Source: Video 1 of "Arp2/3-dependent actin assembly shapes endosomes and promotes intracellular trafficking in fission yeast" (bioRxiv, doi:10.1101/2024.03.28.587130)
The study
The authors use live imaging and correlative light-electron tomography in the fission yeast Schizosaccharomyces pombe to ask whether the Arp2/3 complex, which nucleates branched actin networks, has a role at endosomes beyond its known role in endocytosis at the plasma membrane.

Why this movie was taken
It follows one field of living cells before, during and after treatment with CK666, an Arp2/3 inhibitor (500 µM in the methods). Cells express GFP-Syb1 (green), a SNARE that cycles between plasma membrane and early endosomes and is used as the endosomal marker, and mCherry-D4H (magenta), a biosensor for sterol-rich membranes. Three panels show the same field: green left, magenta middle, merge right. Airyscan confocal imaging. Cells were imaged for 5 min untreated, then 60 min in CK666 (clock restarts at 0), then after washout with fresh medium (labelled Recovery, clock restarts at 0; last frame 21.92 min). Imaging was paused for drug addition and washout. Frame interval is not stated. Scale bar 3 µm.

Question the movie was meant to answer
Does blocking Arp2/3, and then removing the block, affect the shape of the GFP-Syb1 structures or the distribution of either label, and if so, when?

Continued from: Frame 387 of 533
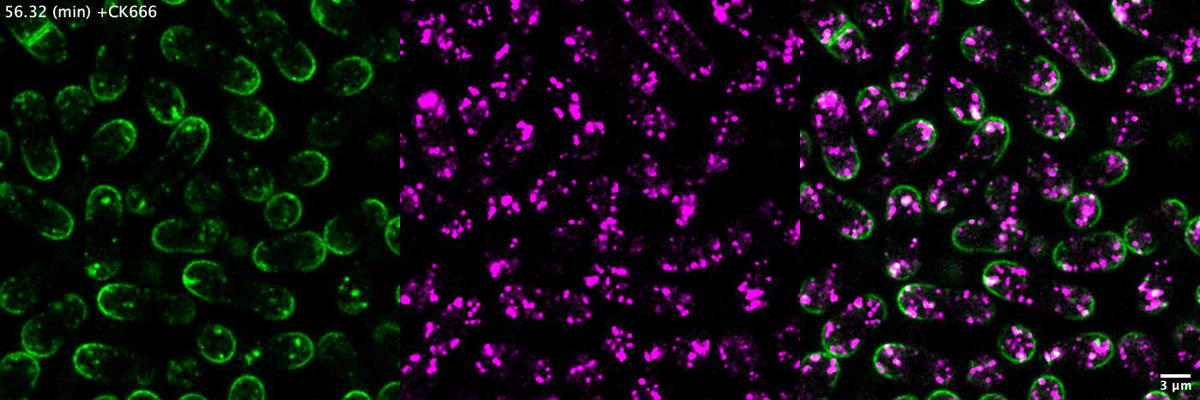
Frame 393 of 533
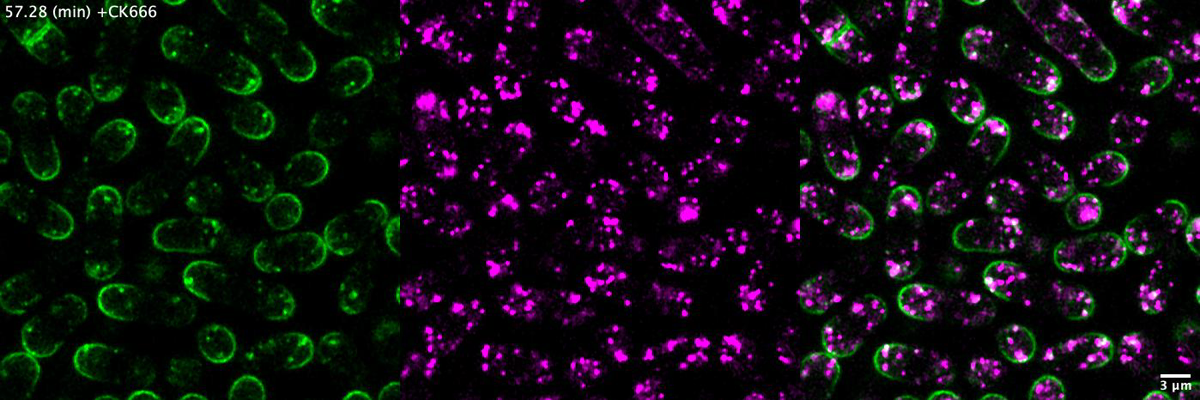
The cells remain in the Arp2/3-blocked state. Over this one minute, Syb1 stays on the tips and septum and D4H stays mostly internal, so neither retrieval nor surface sterol recovers.

The short interval does show that sterol-bearing compartments differ in mobility. In the upright cell noted before, a lobed D4H group stays beneath the Syb1 cap and another stays near the opposite end throughout, both partly overlapping Syb1, while smaller dots nearby change position within about ten seconds. Larger groups are therefore probably tethered, crowded together or simply slower to diffuse, whereas single compartments move freely or cross the focal plane. Lobes within the groups again favour clustering, though enlargement of individual endosomes cannot be excluded.

Bright Syb1 patches where two cell ends touch flare and then weaken by 57.28 min, leaving no lasting tubule. The longer laggard still keeps its faint D4H outline, while the strongest D4H expressor now shows hardly any.

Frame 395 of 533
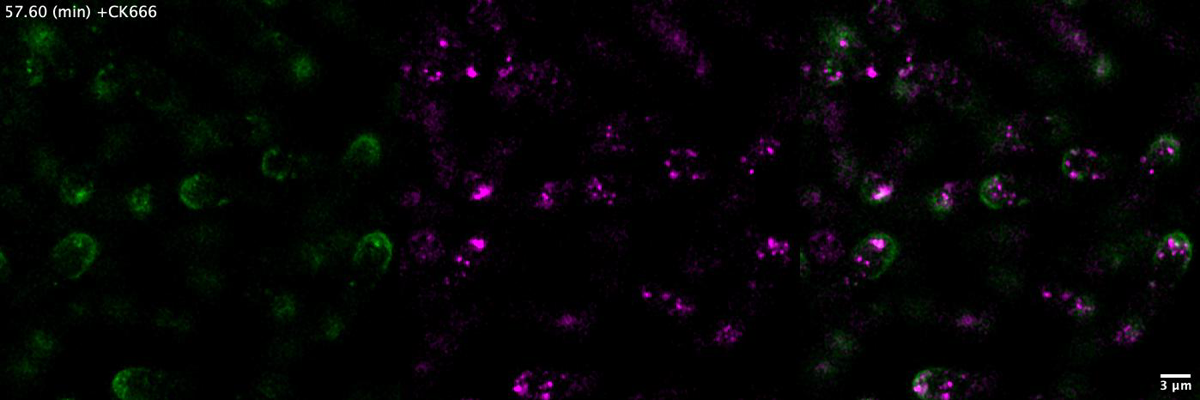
The cells have almost certainly not changed state here: they still hold the Arp2/3 block at 57.44 min, with Syb1 on tips and septum and D4H internal, and the loss of most signal in both labels by 57.60 min is a focus jump. No trafficking step could remove Syb1 from nearly every cap and D4H from nearly every compartment across unconnected cells in about ten seconds, and many cells remain as blurred haze. The clock still reads CK666, so this is not recovery.

The few cells or cell ends that stay sharp at this plane tell the same story. Syb1 forms a dim rim around them, while D4H sits in internal dots and clustered groups, some beneath a Syb1-lined end, without a clear D4H outline. The blocked distribution is therefore probably not peculiar to the plane followed so far. Signal levels and endosome numbers here cannot be compared with earlier ones.

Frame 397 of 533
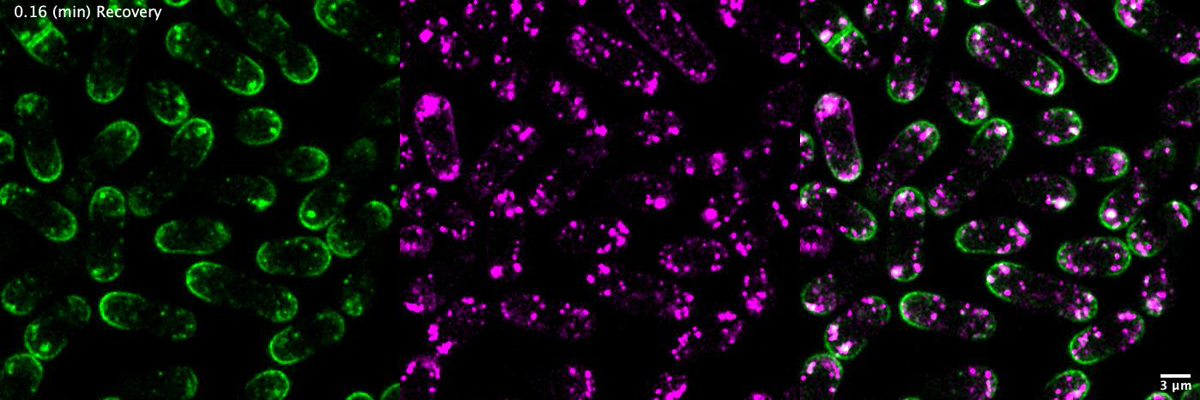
The cells enter washout still largely in the blocked state. Syb1 lines their tips and the septum, while most D4H sits in internal groups. The sharp return of both labels confirms that the loss at 57.60 min was a focus jump, not trafficking. CK666 must leave the cells before Arp2/3 can nucleate new patches, and Syb1 and sterol then have to be moved back. The unrecorded pause means the drug may have been diluting for longer than the clock shows.

Several tips hold bright Syb1 spots that strongly overlap D4H, so sterol-rich endosomes carrying Syb1 are the starting point for recovery. By 0.16 min the Syb1 caps look slightly grainier, with more small puncta beneath some. This could be retrieval restarting, but two frames cannot separate it from focus or flicker. The strongest D4H expressor, which had hardly any outline at the end of treatment, now shows one along both sides. Sterol may already have begun returning to its surface during the pause, although a new focal plane could also reveal it. The longer laggard's outline was there throughout and says nothing about recovery.

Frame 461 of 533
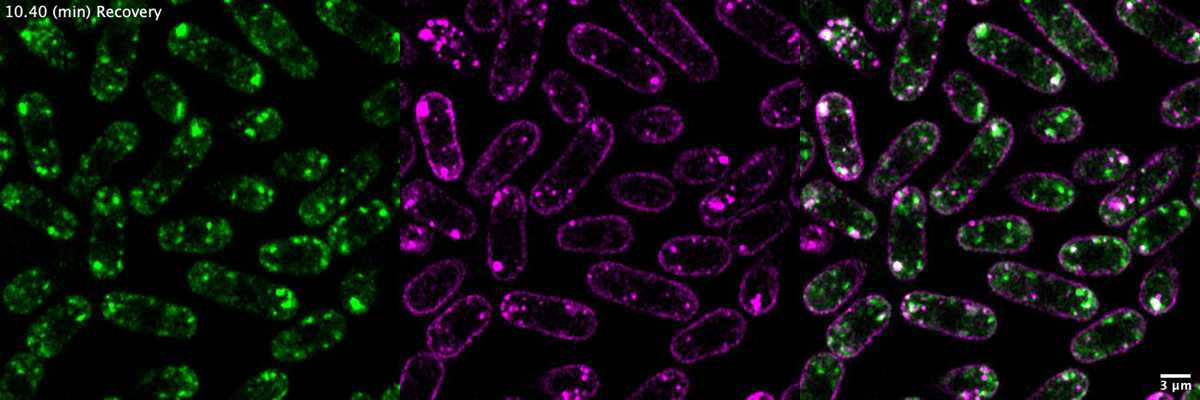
The cells have restarted Syb1 retrieval and are returning sterol to the plasma membrane, so both responses to CK666 are reversible. Syb1 leads slightly: the edge signal is half-way back by about 4.3 min and mostly down by about 9 min, as Syb1 fills more numerous internal structures. This suggests that renewed Arp2/3 patches are internalising the stored Syb1.

D4H overlaps with it rather than waiting. Outlines begin to strengthen by about 2 min, are half-way back by about 6.6 min and continuous in most cells by 8.6–10.4 min as internal dots dwindle. Vesicle recycling could carry sterol back, but earlier work found this return unhindered by Brefeldin A or by loss of the exocyst subunit Sec8, which favours non-vesicular transfer (PMC7265315).

The endosomes rebuild as well. By about 4–5.5 min nearly a third are elongated again, close to the untreated share, and they are larger and clearly more numerous than in the drug. Shape therefore recovers while much D4H is still internal, so neither rounding nor recovery simply follows sterol load.

Recovery is staggered: the dividing cell loses its Syb1 septum line yet still holds many Syb1- and D4H-positive spots, and bright spots carrying both labels persist near some tips.

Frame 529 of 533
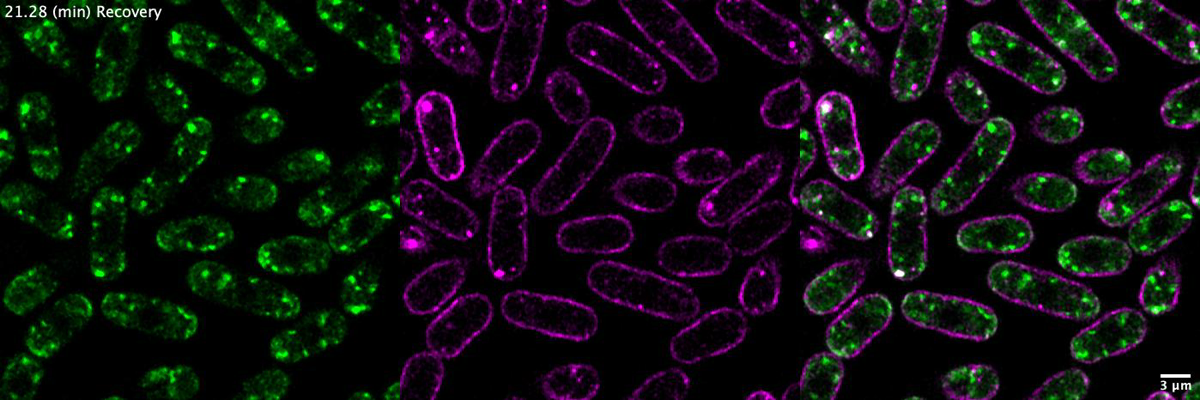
The cells are finishing the return of sterol to the plasma membrane and have re-established a Syb1 loop much like the untreated one. Between 10.40 and 21.28 min after washout, D4H outlines become smoother and more continuous while internal D4H dots dwindle. The slowest cells catch up: one near the field's edge, still packed with D4H- and Syb1-positive spots at 14 min, loses most over the next few minutes, and an elongated cell's D4H cluster shrinks to a small spot that comes and goes.

Syb1 stays internal in many endosomes, with only weak rims at some ends, so delivery and retrieval are again balanced. About 30% of them are elongated and their number is back to the untreated level, so the endosome population has regained its earlier form. Most now lack D4H: they lose accessible sterol but keep Syb1, as expected if sterol leaves by lipid transfer.

Secretion has a new target too. The longer laggard, the cell that kept its D4H outline through treatment, gathers Syb1 at opposite sides of its middle from about 14 min and forms a band by about 19 min, probably the start of division.

Recovery is incomplete: the strongest D4H expressor and one upright cell keep bright double-labelled spots near a tip.

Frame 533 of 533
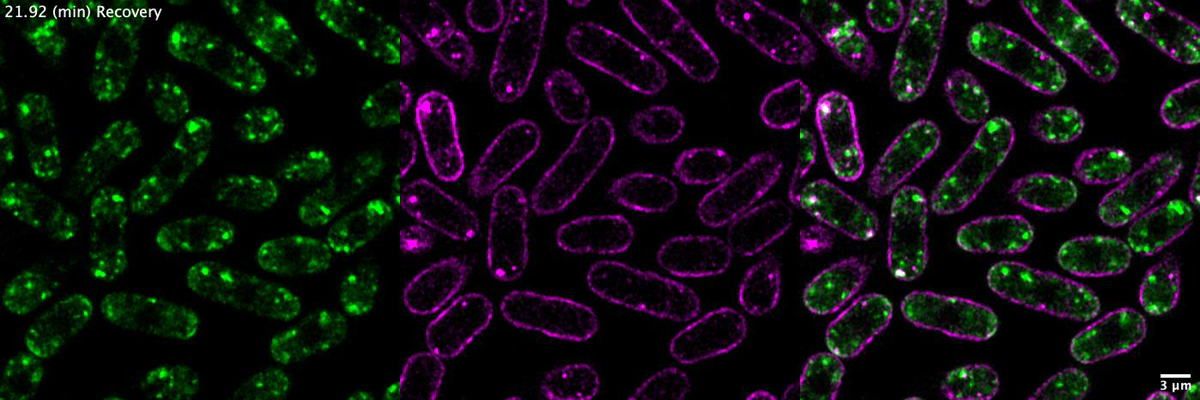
The cells are holding their recovered balance, with no net shift over these last 0.64 min: D4H stays at the plasma membrane and Syb1 stays in mobile internal endosomes with weak rims at some ends. Renewed branched actin is therefore probably keeping retrieval in step with delivery.

Individual compartments still change within tens of seconds. In one elongated cell, a D4H spot near the end stays bright until about 21.6 min, then fades and is gone by 21.92 min, while a separate Syb1 patch beside it persists as a short rod. The two labels thus mark partly different compartments, although the spot may have left focus rather than lost sterol. In a neighbouring cell, Syb1 spots at one tip draw together into an elongated patch, as in baseline. The longer laggard keeps its new mid-cell Syb1 band.

The strongest D4H expressor and the upright cell keep their double-labelled tip spots, so some sterol-rich endosomes outlast the recovery recorded here. Overall, Syb1 trapping, sterol redistribution and the loss of elongated endosomes all prove largely reversible. At any moment only some endosomes are elongated, so the shape change belongs to the population rather than to single lasting tubules.

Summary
Fission yeast deliver Syb1 to the plasma membrane on secretory vesicles and retrieve it by endocytosis, which needs Arp2/3-built branched actin. Before treatment the two balance: Syb1 sits mostly in internal endosomes, about a third of them elongated, and D4H marks accessible sterol at the plasma membrane. Within about 4 min of CK666, Syb1 accumulates at growing ends and the septum, probably because delivery continues while retrieval stalls. Over the same minutes the endosomes round up, and by 7–15 min only about a sixth are elongated. D4H first rises at the Syb1-capped ends, to more than twice the level on the sides by about 10 min. It then moves inside: dots increase from roughly 13–16 min, become widespread by 21–27 min, and hold most detectable D4H by about 36–39 min. About two thirds of the dots overlap Syb1. The blocked state persists to about 57 min while D4H compartments split and regroup.

After washout, surface Syb1 is half-way back by about 4.3 min and surface D4H by about 6.6 min. Elongated endosomes reach nearly their untreated share by 4–5.5 min. Most outlines are continuous by about 10 min; slower cells follow, and a few double-labelled spots remain at 21.92 min.

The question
Both distribution and shape change. CK666 traps Syb1 at the plasma membrane within minutes (frames 37–59) and moves D4H inside later (frames 127–277). Washout largely reverses both, Syb1 slightly ahead (frames 397–529).

Internal Syb1 structures change from partly elongated to small and round at about 2–5 min (frames 48–90), some ten minutes before D4H moves inside. The elongated share falls from 34% to about 17%, typical length from 0.72 to 0.55 µm, and number by about a quarter. Late in treatment the share creeps up to 28%, perhaps as spots touch, but they stay smaller and fewer. Number, size and elongation return close to baseline after washout. Because rounding precedes sterol arrival, accumulated endosomal sterol cannot be its cause. Light microscopy cannot tell a true tubule from adjacent puncta, or clustering from enlargement; that needs tomography. Without a solvent control the movie alone cannot assign the effects to Arp2/3, though an *arp2* mutant reproduces the sterol shift (PMC7265315).

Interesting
1. *Endosomes round up while sterol is still at the surface.* Branched actin may act on endosomes directly, or endosomes may shrink because endocytosis no longer feeds them. I am confident in the order, not the mechanism. Test: measure Syb1 endosome shape in endocytosis mutants such as *end4*, with and without CK666.

2. *Sterol gathers at capped ends before it leaves.* The pattern is clear and matches a reported transient polar enrichment (PMC7265315). Continued delivery without retrieval is one explanation; altered sterol accessibility is another. Later loss takes roughly 15 min once under way and return about 10 min, so most of the apparent asymmetry is the long initial lag. Return probably does not use secretory vesicles, since it survives Brefeldin A and loss of Sec8 (PMC7265315). Test: block secretion before adding CK666 and ask whether D4H still gathers at the ends.

3. *Cells differ in sterol loss.* Of two late elongated cells, the shorter loses its outline by about 39 min and then fills with bright dots; the longer keeps a thin outline throughout and starts to divide after washout. Cell-cycle stage, transfer capacity or sensor level could differ. I am moderately confident, because focus interferes and these are two cells. Test: quantify D4H and Ltc1 in single cells against cell length.

